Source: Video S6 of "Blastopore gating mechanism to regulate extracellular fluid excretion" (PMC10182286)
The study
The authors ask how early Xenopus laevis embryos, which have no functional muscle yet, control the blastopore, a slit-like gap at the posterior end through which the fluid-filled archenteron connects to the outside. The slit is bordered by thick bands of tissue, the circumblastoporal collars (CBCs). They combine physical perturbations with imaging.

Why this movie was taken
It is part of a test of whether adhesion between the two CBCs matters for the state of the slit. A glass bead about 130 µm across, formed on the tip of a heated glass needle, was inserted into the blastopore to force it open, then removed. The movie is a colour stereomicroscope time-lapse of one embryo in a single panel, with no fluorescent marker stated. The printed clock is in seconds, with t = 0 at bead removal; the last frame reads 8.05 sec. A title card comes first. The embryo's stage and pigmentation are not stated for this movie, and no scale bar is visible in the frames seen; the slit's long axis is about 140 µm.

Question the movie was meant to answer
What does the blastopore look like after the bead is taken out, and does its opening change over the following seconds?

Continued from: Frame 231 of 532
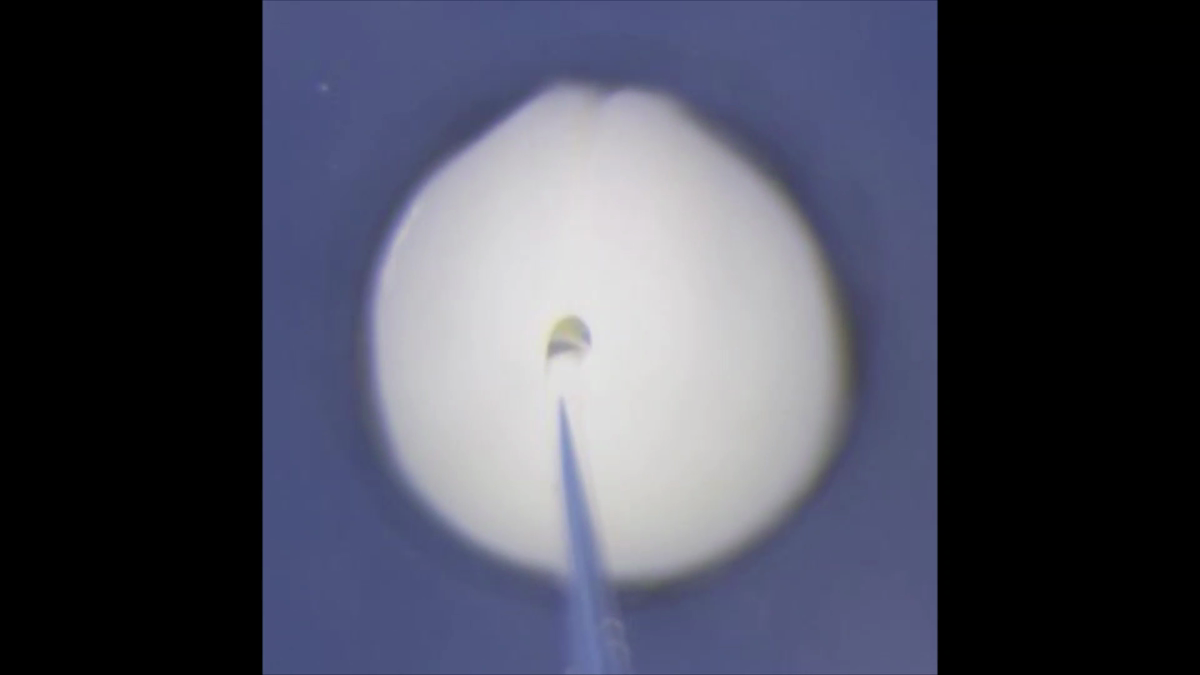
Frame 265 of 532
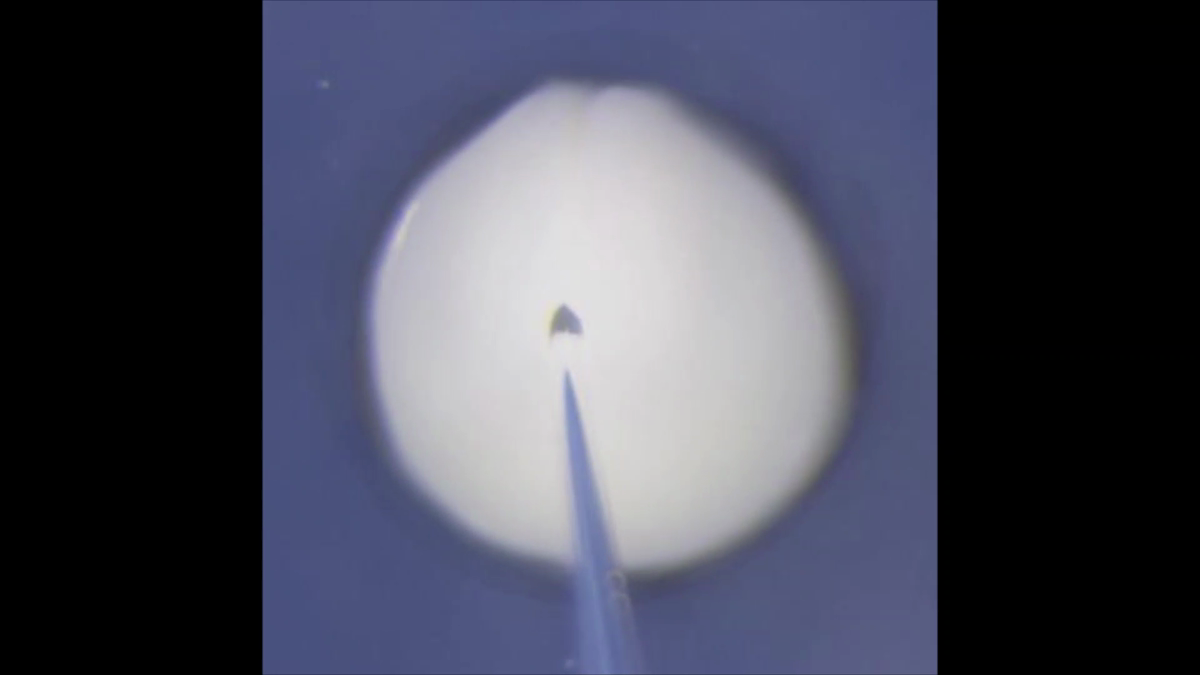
The collars are probably being held apart by a bead that is now seated in the blastopore. The bead's pale disc is no longer seen on the surface; the arch-shaped dark patch narrows to a pointed cap, with its apex toward the neural-fold-like ridges, like the stretched corner of a slit beyond a bead that fills the rest of it. The cap travels with the needle tip by more than half a bead width, whereas the embryo's outline and ridges move far less, so the slit's rim is probably compliant enough to be dragged along by the bead. Refraction in the clear bead adds to the contrast, so the cap's width is not a reliable width of the opening.

The embryo also sways slightly with the needle's sideways movements, fitting continued contact. Narrowing of the cap is not collar recoil, since the needle remains in place and no clock is running; it more likely reflects how deep the bead sits and at what angle. Contacts between the collars must be lost where the bead separates them, but whether archenteron fluid escapes around it cannot be seen.

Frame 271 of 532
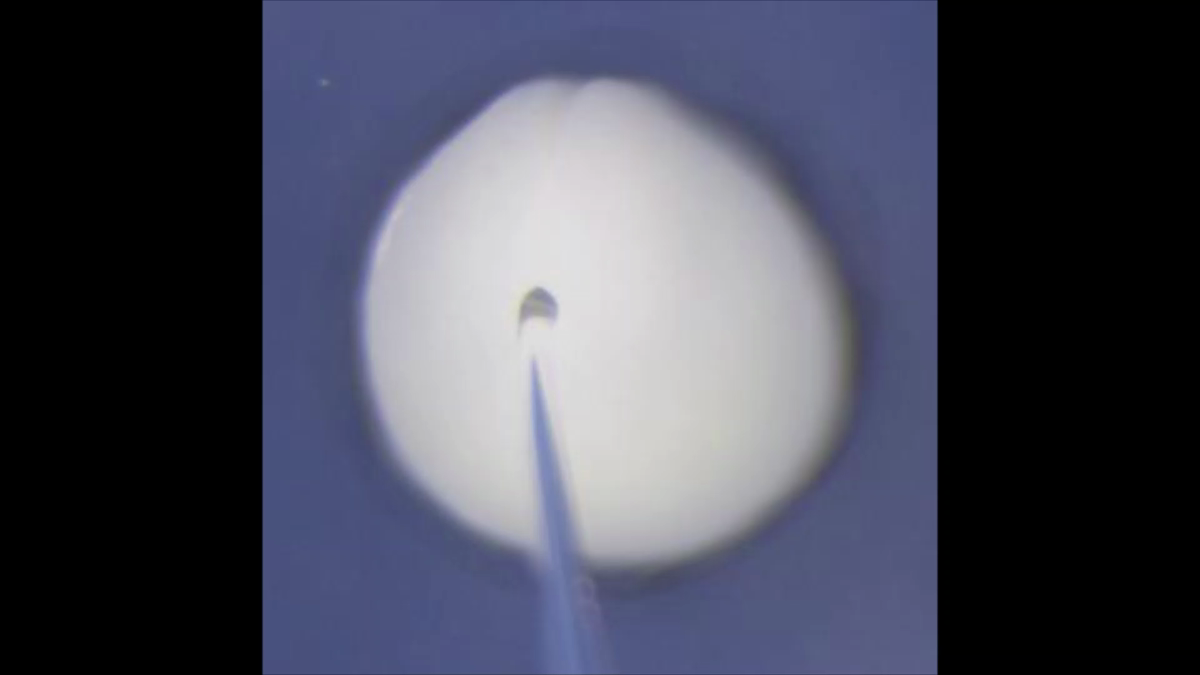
The embryo is now being pulled along and slightly rolled by the bead, so bead and tissue are mechanically coupled, probably near the collars. As the needle moves sideways and toward the neural-fold-like ridges, the ridges and near flank follow over roughly a third of that distance while the debris stays still, and the ridge contour rounds a little. The remaining motion must be taken up by local stretching of soft tissue or by the bead slipping. Without knowing how the embryo is held, this cannot be read as collar stiffness.

The dark cap widens and becomes rounder, with a pale streak crossing it. That fits collars being spread around a bead seated in the slit, but the cap still travels with the needle, and a tilting clear bead could produce the same change by refraction. Its width is therefore not yet a measure of blastopore opening. The needle remains in place and no clock is running, so recoil has not been tested.

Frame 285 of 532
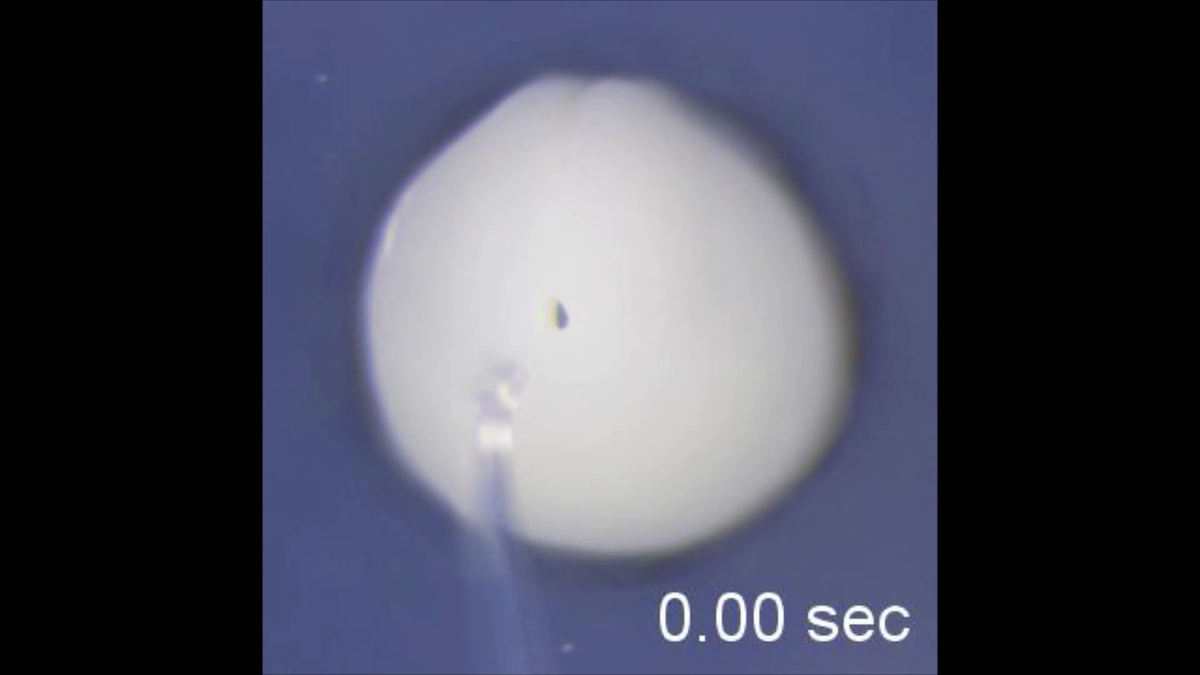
The collars have just been released from the bead and have already come much of the way back together, but the blastopore remains open. The bead slides out intact on its needle, its pale disc reappearing on the surface just before it clears, and leaves a dark, half-moon gap that stays with the embryo. This shows that the bead had been seated between the collars and places the blastopore near the centre of the facing surface, its long axis pointing roughly toward the neural-fold-like groove.

Taking the bead as a 130 µm scale, the dark gap is about 70–80 µm long and 35 µm wide, so the rim had recoiled by the time it could be seen, a fraction of a second before the clock reads 0.00. Part of the stretch was therefore probably elastic. The rim also springs sideways from where the needle had dragged it, although the embryo as a whole stays slightly rolled. The gap first seems to widen, probably because the clear bead still covers part of it, and then narrows a little before the clock starts.

Fresh adhesion is unlikely to have driven so prompt a recoil; stored elastic stress or existing actomyosin tension fits better. Whether the remaining gap closes is now the test.

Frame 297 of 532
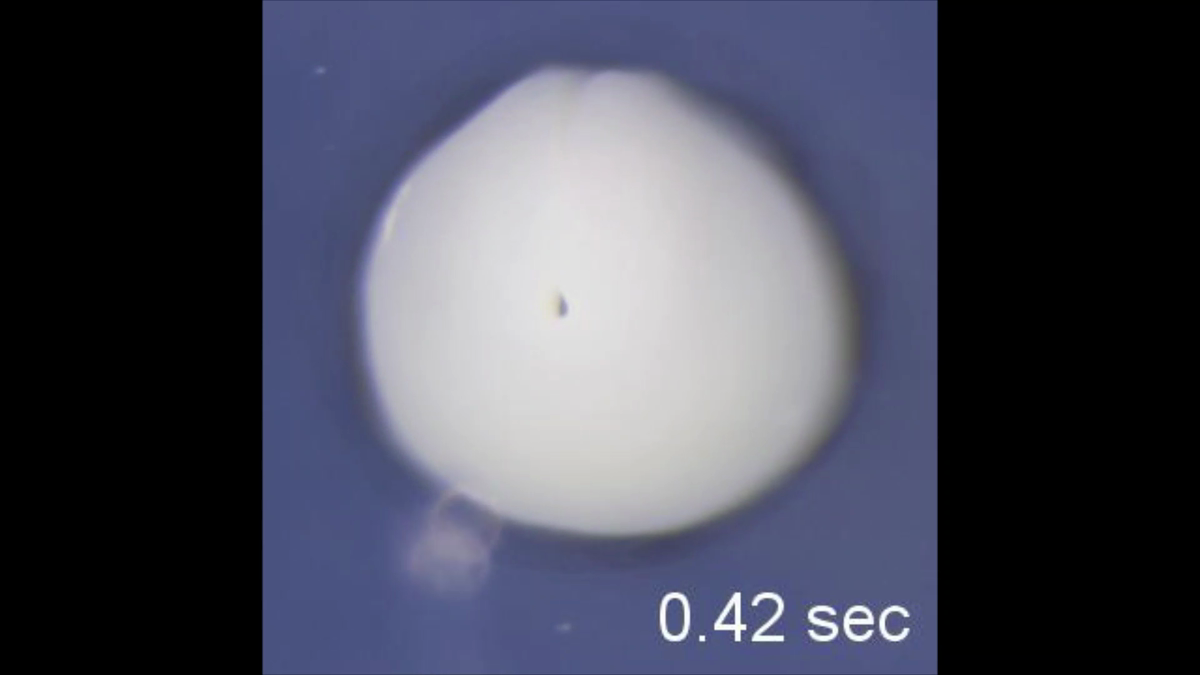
The collars keep closing after the bead has left, but more slowly than in the first snap back: over 0.42 s the blastopore shrinks from a half-moon to a smaller, still open sliver. Its dark area loses about a quarter of its length and a similar share of its width, so the rim draws in along both axes rather than only pushing the two sides together. The opening is only a few pixels wide, so these proportions are rough.

The bead is clear of the slit throughout, so it no longer props the tissue apart or hides the gap. The slight upward shift and flattening of the embryo are shared by the debris and do not show tissue deformation.

A fast recoil followed by slower narrowing suggests viscoelastic collars under stored stress or existing tension. Archenteron fluid leaving through the slit could also slow closure, though no flow is visible. The long sides narrow while they are still apart, so adhesion between them is unlikely to drive this step. The loss of length could include rims zipping together at the slit's ends, where contact cannot be resolved.

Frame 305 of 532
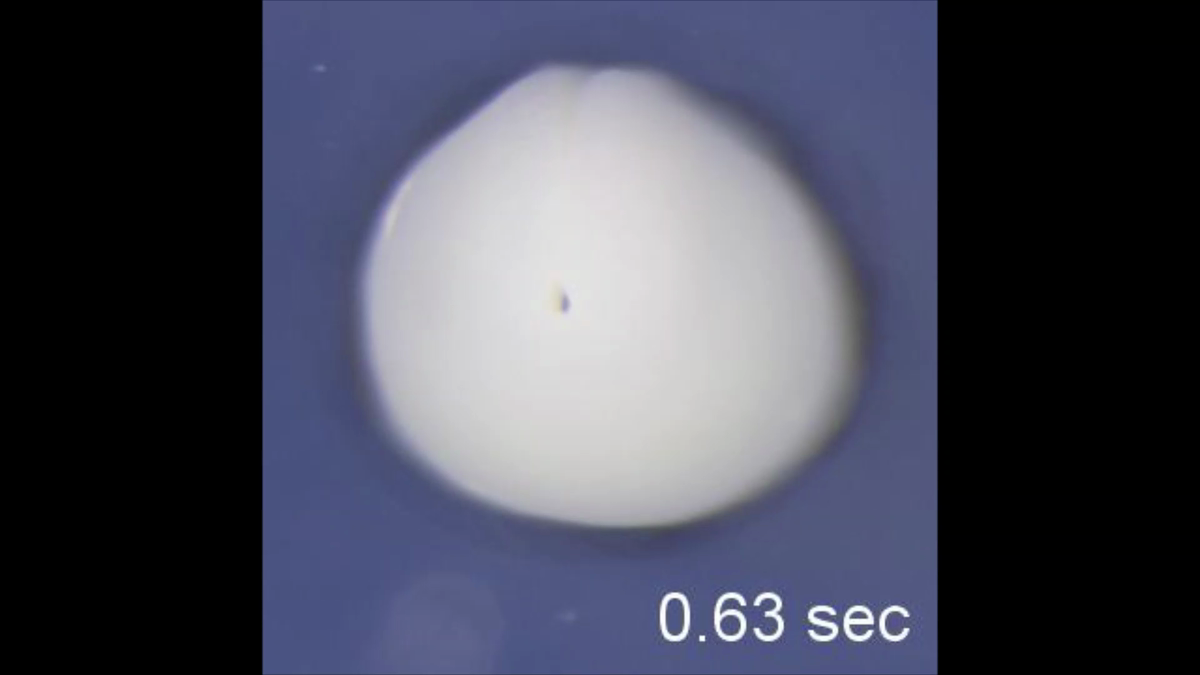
The collars are still drawing together, and not yet clearly slowing: over 0.21 s the blastopore's dark sliver loses roughly another quarter of its area, becoming shorter, narrower and paler, but it has not closed. In proportion to what was left, this is about as fast as in the interval before. Paling probably means that the rims cover more of the shadowed archenteron entrance, although a gap this thin is blurred by the image and cannot be measured closely.

Steady proportional closing fits viscoelastic tissue, in which the speed of return falls along with the remaining stretch; drag within the collars or from fluid in the slit would set the rate. Xenopus gastrula tissue loaded by suction also behaves as a simple viscoelastic material (PMC3011006). It does not separate passive elasticity from existing actomyosin tension.

The embryo's lower margin appears to rise while the neural-fold-like ridges barely move. Nearby debris shows the same uneven shift, so this is probably optical distortion or flow as the needle withdraws, not contraction of the embryo. The collars receive no further push from the bead, and nothing shows that their long sides have touched or re-adhered.

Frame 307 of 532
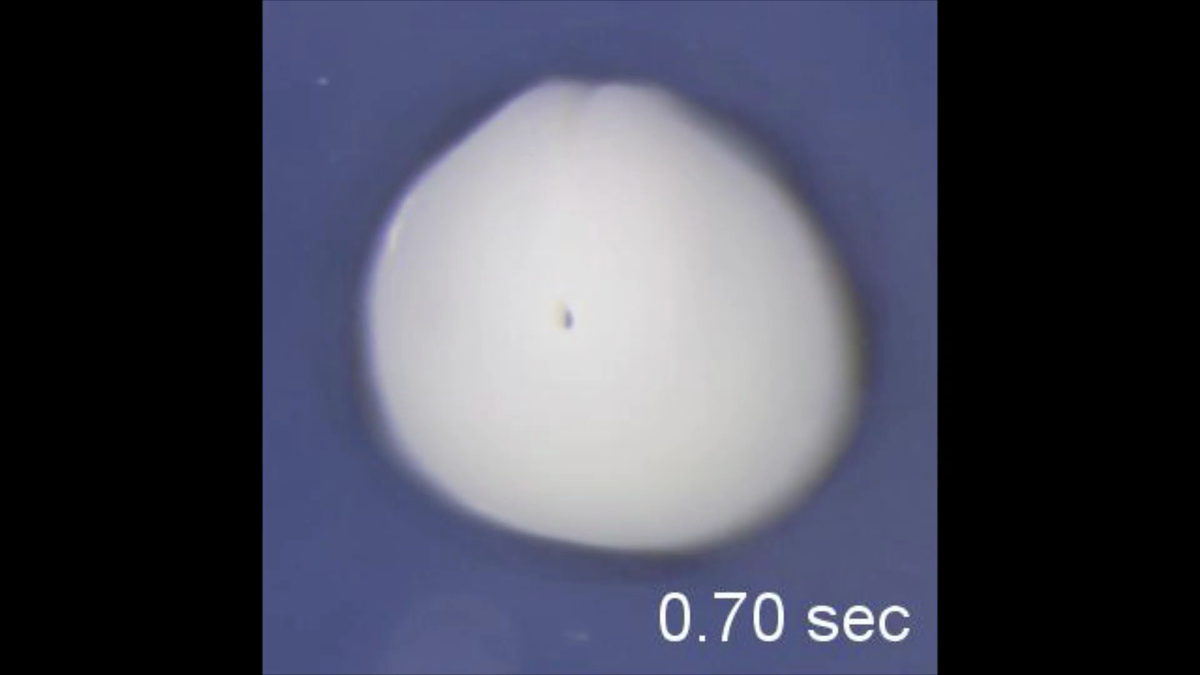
The collars show no measurable further closing over this 0.07 s, and the blastopore remains a small, dark sliver. It is perhaps a little paler, but the difference is no larger than the blur, so the slow phase of recoil may be continuing below what the image can resolve. A brief pause would look the same.

The embryo's lower margin drops back, reversing the flattening seen just before. Debris in the surrounding medium shifts the same way, and more below the embryo than above it, so the embryo has not contracted and relaxed. This supports the earlier reading of optical distortion, probably from a rippling liquid surface after the needle's withdrawal. Because that distortion also stretches the slit's image, small changes in its length cannot be assigned to the collars until it settles. The opening's persistence still does not show whether the last approach needs adhesion or merely more time for viscoelastic recoil.

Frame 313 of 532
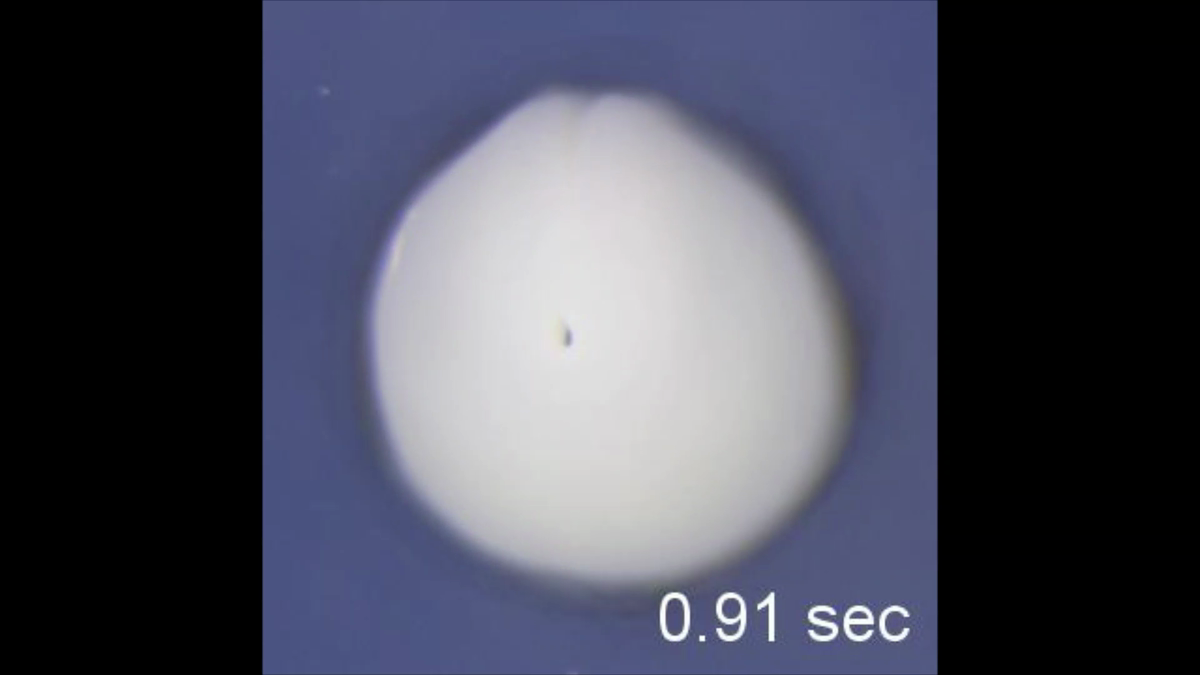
The collars hold the blastopore as a small open sliver over this 0.21 s, with no closing that can be separated from image distortion. The slit looks slightly slimmer, but the whole embryo also appears a few percent narrower and taller, so at most a slow creep of the collars is hidden here. Most of the recoil was therefore spent within the first half second or so. The remaining gap probably reflects viscous resistance in the stretched tissue, or a balance between residual closing stress and whatever keeps the rims apart.

The embryo's lower flank seems to slant and then round out, while the ridges shift less and the slit by an intermediate amount. Debris beyond each end follows the same gradient, which again fits a rippling liquid surface rather than contraction or refilling of the archenteron. Nothing yet shows the rims meeting, so adhesion's part in the final seal remains untested.

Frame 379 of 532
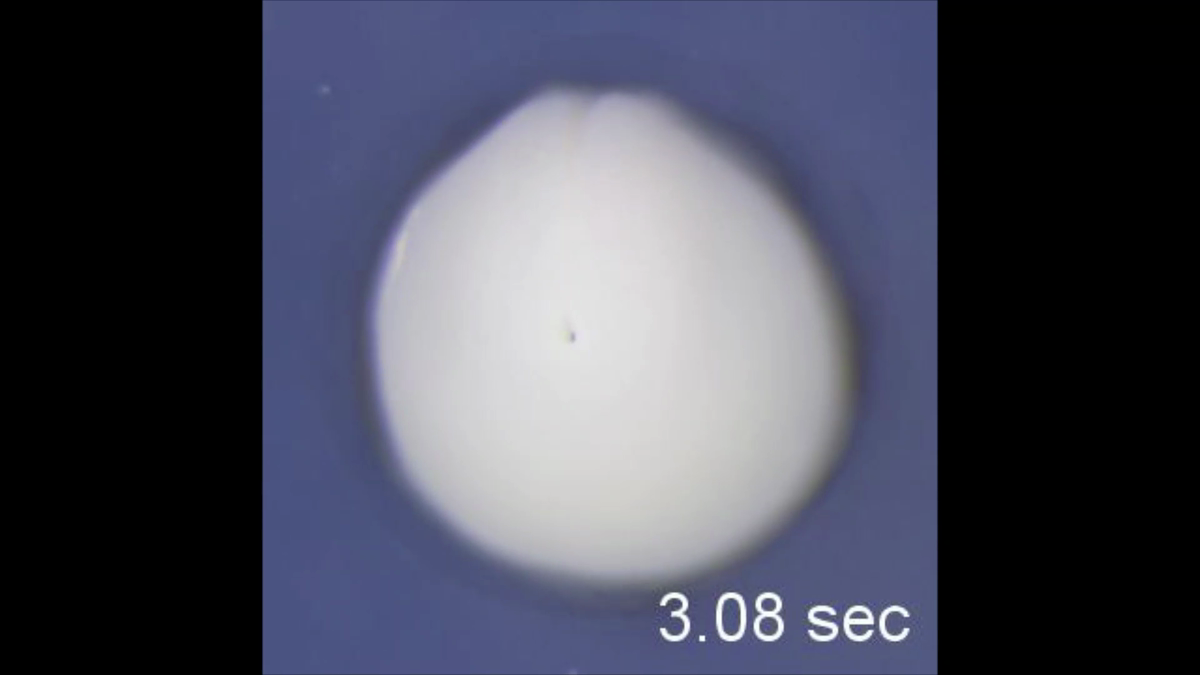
The collars are still drawing together, and the blastopore shrinks from a sliver to little more than a dark speck, roughly half its former length, without quite closing by 3.08 s. The embryo's outline is now nearly steady, so this is tissue movement rather than the earlier image distortion. It also weakens my idea that the gap had settled into a force balance: closing stress was still at work.

Most of this narrowing comes before about 2 s, with a slower decline after, as expected of viscoelastic tissue relaxing against internal drag. A faint trace extends from the speck toward the neural-fold-like ridges, so the rims may be meeting first at that end, where adhesion could begin to help; shading cannot be excluded.

The seconds-long timescale suits stored elastic stress or existing actomyosin tension better than cell rearrangement, but it does not separate those two. Fluid drag or a partly drained archenteron could also shape the approach.

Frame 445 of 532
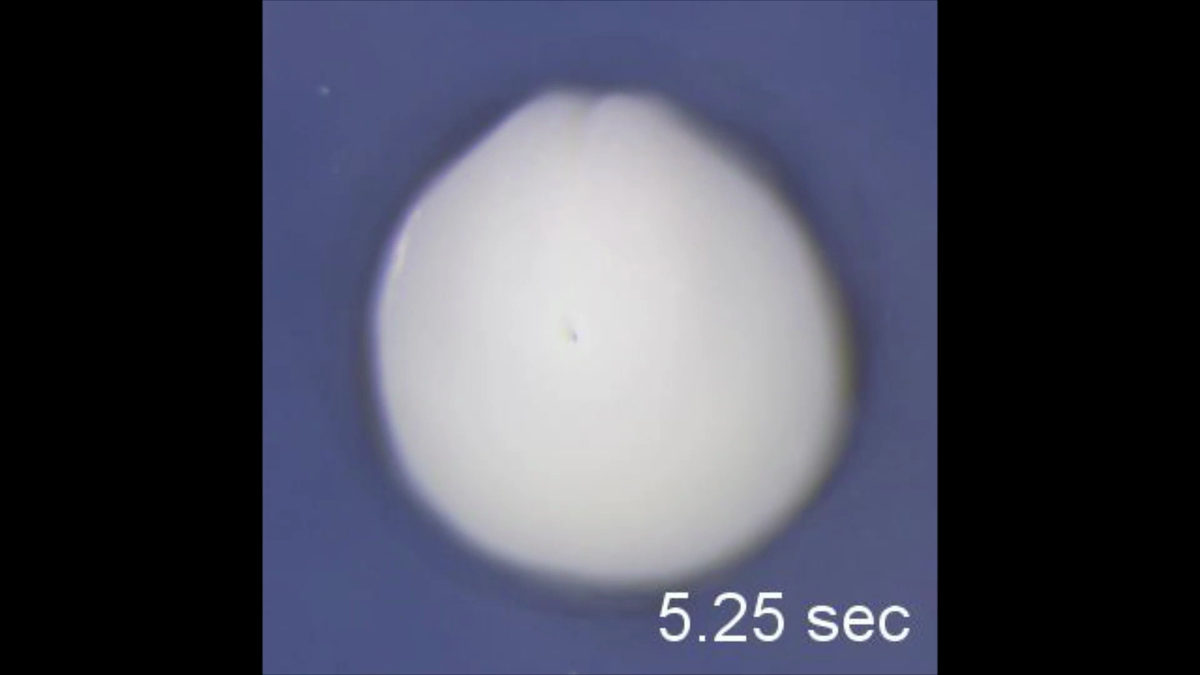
The collars are probably still creeping together, much more slowly than before: over 2.2 s the blastopore's remaining dark speck fades gradually and becomes slightly slimmer, while the embryo's outline and ridges hold still. The speck is now so small that paling is better evidence than width. It probably means that the rims are covering the last of the shadowed entrance, but a shallow dimple between collars that already touch would look much the same, so a through-channel can no longer be assumed.

The faint trace toward the neural-fold-like ridges persists, which modestly favours a line where the rims have met over passing shading. This long, slowing tail continues the viscoelastic relaxation, with little stored stress left to drive it. Because the rims are now close, early adhesion could also help from here, but it is an unlikely main driver of the much larger closure that came while the long sides were visibly apart.

